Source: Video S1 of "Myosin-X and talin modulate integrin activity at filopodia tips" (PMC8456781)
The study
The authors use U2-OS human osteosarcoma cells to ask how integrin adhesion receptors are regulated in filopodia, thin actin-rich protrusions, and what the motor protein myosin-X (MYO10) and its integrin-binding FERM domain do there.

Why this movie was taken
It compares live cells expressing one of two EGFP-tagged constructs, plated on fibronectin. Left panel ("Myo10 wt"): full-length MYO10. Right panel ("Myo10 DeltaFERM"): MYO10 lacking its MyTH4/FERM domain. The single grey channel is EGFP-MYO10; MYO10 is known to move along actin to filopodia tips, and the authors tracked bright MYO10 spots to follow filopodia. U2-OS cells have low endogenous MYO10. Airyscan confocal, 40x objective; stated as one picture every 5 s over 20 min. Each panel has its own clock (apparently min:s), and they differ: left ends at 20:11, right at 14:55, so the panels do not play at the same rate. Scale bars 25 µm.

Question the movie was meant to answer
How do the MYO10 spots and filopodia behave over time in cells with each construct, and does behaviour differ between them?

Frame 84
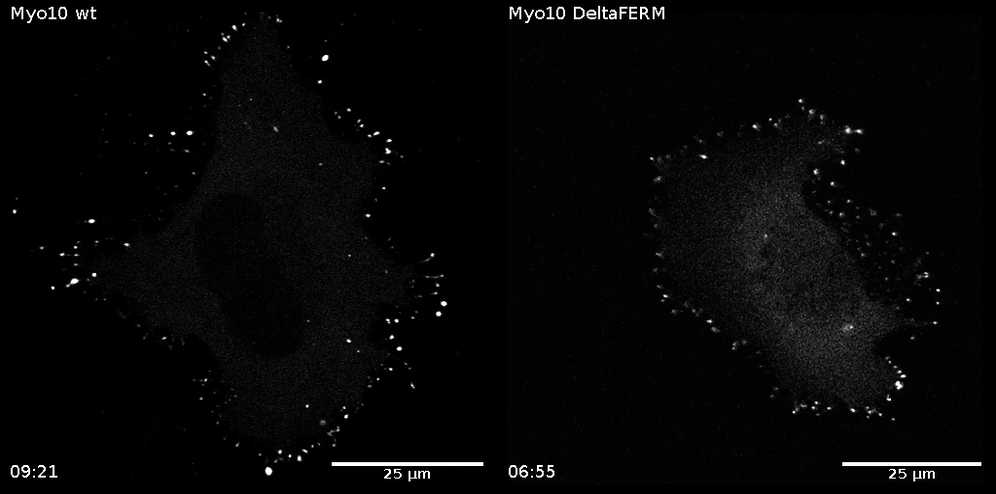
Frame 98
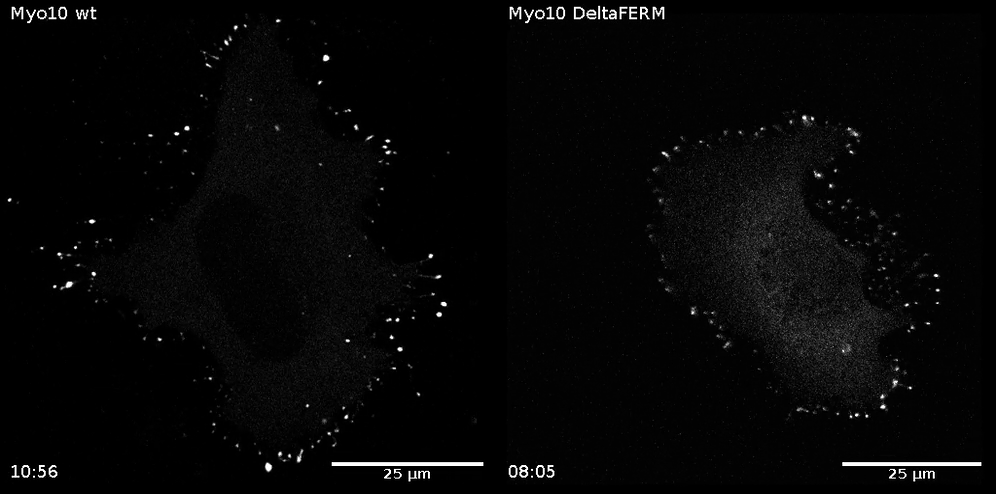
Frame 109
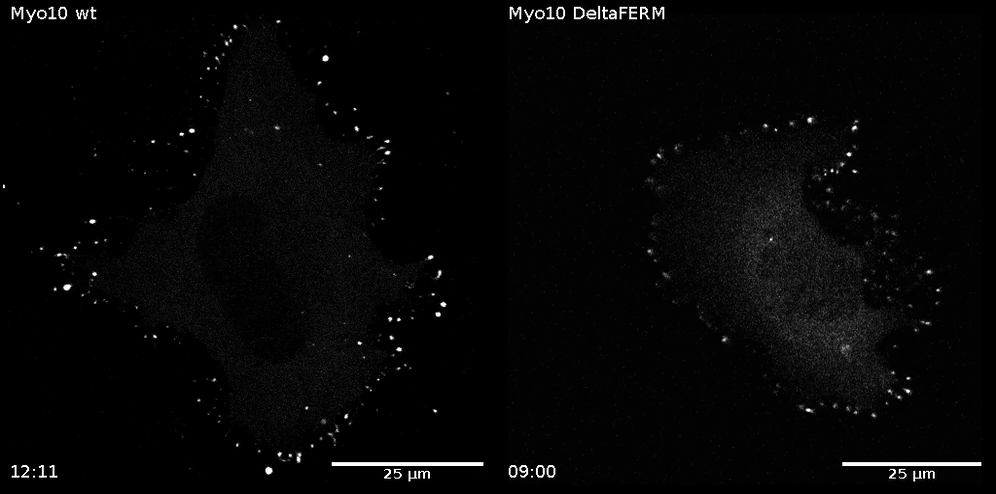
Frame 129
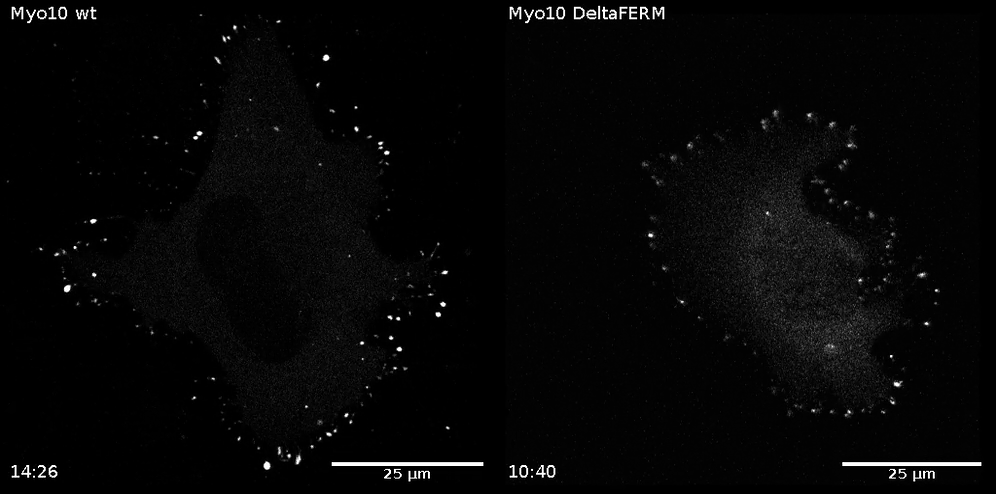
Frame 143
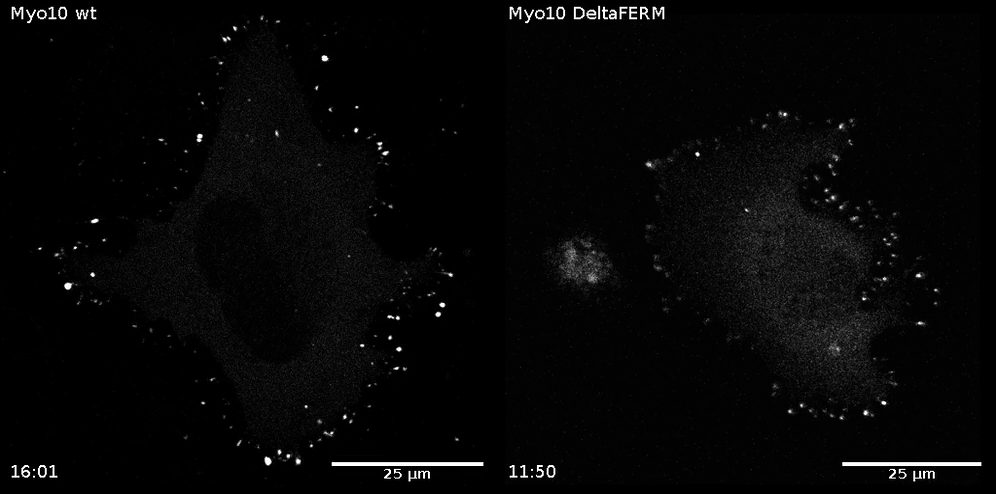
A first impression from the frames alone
A lamella fills in among pre-existing stationary tips, and the longest-held tip comes apart only after the lamella reaches it. Seen: the process broadens among filopodia whose tips stay put. The brightest tip, compact for about 17 min, gives way to small spots and streaks after 17:15, when the edge is already at it. Inference: filopodia may mark sites for later lamellar advance, and tip clusters may be taken apart when branched actin takes over the parallel bundle, perhaps with handover to a growing adhesion. Filopodial adhesions seeding later adhesions is known in other work. The new element would be the timing of MYO10 release. One tip makes this a lead only.

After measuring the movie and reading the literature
A bright filopodium tip scatters at the cell edge
In one cell, one very bright spot of the motor protein MYO10 stays compact for about 17 minutes, slides about 1.5 micrometres back towards the spreading cell edge and then breaks into a streak and small spots, but other bright tips touched by the cell body did not clearly break up more often than tips that were not.

The question is whether an advancing lamella takes apart the MYO10 cluster at a long-lived filopodium tip. The test that decides this came out without a clear effect. In this cell, 5 of 19 bright spots in contact with the cell body for at least three minutes lost more than half their signal, against 2 of 18 matched spots kept outside it (p=0.40). Of seven spots first contacted after frame 10, five kept their brightness. The numbers are small, so a moderate effect is not excluded. Cause cannot be tested at all here: there is one channel, one cell and no other movie.

What is seen. A thin process on the left of the wild-type cell roughly doubles in area, starting well before frame 84. One tip, the brightest, stays compact until about frame 154, becomes a streak along its filopodium within a minute, and ends as small spots, some running outward. A steady neighbour about 4 µm away rules out focus or bleaching, and drift is negligible.

The description needs correcting. The tip is not stationary: it slid in by about 1.3 µm, came back, and slid in again by about 1.5 µm just before breaking. It met the edge partly by moving to it. The time of arrival depends on the measure, from frame 121 to 149, or after 160 at the fixed site, which is after breakup began. It is not the longest-held tip either.

Evidence on both sides. For contact: raw loss rates were about three times higher at or inside the edge, about four or five of those eleven events look real by eye and none of the three outside does, and the tip survived its first inward trip but not the second. Against: the matched comparison, the neighbour that sits unchanged in cell body for the whole movie, and one loss that was a tip retracting into the cell.

I favour, by inference and for this tip only, an ordinary ending: the tip slips, MYO10 spreads back along the shaft and feeds new filopodia. Its earlier survived slide counts against slippage alone.

The source paper uses the movie for spot lifetimes; Figure 3I shows minutes 1-4 and another region, and Figure 7F and S1I repeat lifetime bins. Lamellipodia advancing over filopodia and converting their adhesions is published in U2-OS MYO10 cells and for beta3 integrin; MYO10 tip disintegration is published too. What remains is the timing of MYO10 loss, seen in one tip.

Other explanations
R1 (about 20%): lamella arrival triggers the breakup (first reader). Matched test came out null: 5/19 in contact against 2/18 outside, p=0.40; small numbers, so a two-fold effect is not excluded. AGAINST: 5 of 7 later arrivals survive (one of these, (266,461), lies at the label mask); B is compact with cell body around it for all 180 frames; the loss at (129,248) is a tip retracting into the body. FOR: order is right by three of four arrival measures; raw loss rate of spots >=2500 units is 0.015/min outside (3 in 206 tip-min) against 0.055 at the edge and 0.042 inside (11 in 222); on viewing, 0 of the 3 outside and about 4-5 of the 11 contact events are real fading or fragmentation (post hoc, by eye); another tip on the right splits at f120-130 as the edge nears.
R2 (about 15%): A was a cluster of several tips that came apart. FOR: satellites join and leave at f1, f84, f98-120. AGAINST: round and single at f111-152.
R3 (about 5%): focus, bleaching or display. AGAINST: steady neighbour, change of shape.
Handover to a growing adhesion: not testable with one channel.

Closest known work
Nearest: PMC6345628 (opened, passages). U2-OS cells expressing MYO10, live on fibronectin: paxillin clusters in shafts of stable filopodia give rise to focal adhesions upon lamellipodia advancement. Same: lamella advancing over stabilised filopodia. Left as new: the timing of MYO10 loss at the tip, here 1 tip.
PMC4167701 (opened, passages): beta3-integrin filopodia adhesions mature if the lamellipodium pauses or cycles and disassemble if overrun quickly; non-adherent distal tips bend, fracture or are recycled. Differs: integrin, not MYO10.
PMC6689027 (opened, passages): MYO10 tip comets disintegrate into centripetal patches after formin inhibition; retrograde movement sometimes in controls. Differs: not tied to lamella arrival.
PMC5651867 (opened, passages): MYO10 at leading-edge adhesions starts filopodia and second extensions; says lamellipodia can advance along filopodia and embed their bundles.
PMC11527427 (opened, passages): MYO10 counts in U2-OS puncta; accumulation stops at retraction; splitting and merging noted and excluded.
PMC2639383 (opened, passages): Arp2/3 puncta in filopodia; no MYO10 release in the passages read.

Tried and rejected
Drift, duplicates and saturation checked. The first rate comparison favoured contact about three-fold, but many 'losses' were linking errors, merges, elongations or label-mask effects, so a matched comparison was run and found no clear difference. That comparison also carries tracking errors (tip A's early part appears as an outside track ending at f111, and one edge spot is at the mask) and is small. Tracks that end before f178 are 7 of 19 in contact and 5 of 18 outside. Front tracking by column median is jumpy because tips contaminate it. The first population list contained labels and scale bar and was rerun masked. DeltaFERM cell not analysed for this question. Speeds use the left clock (6.76 s/frame) and would be about 35% higher at 5 s.

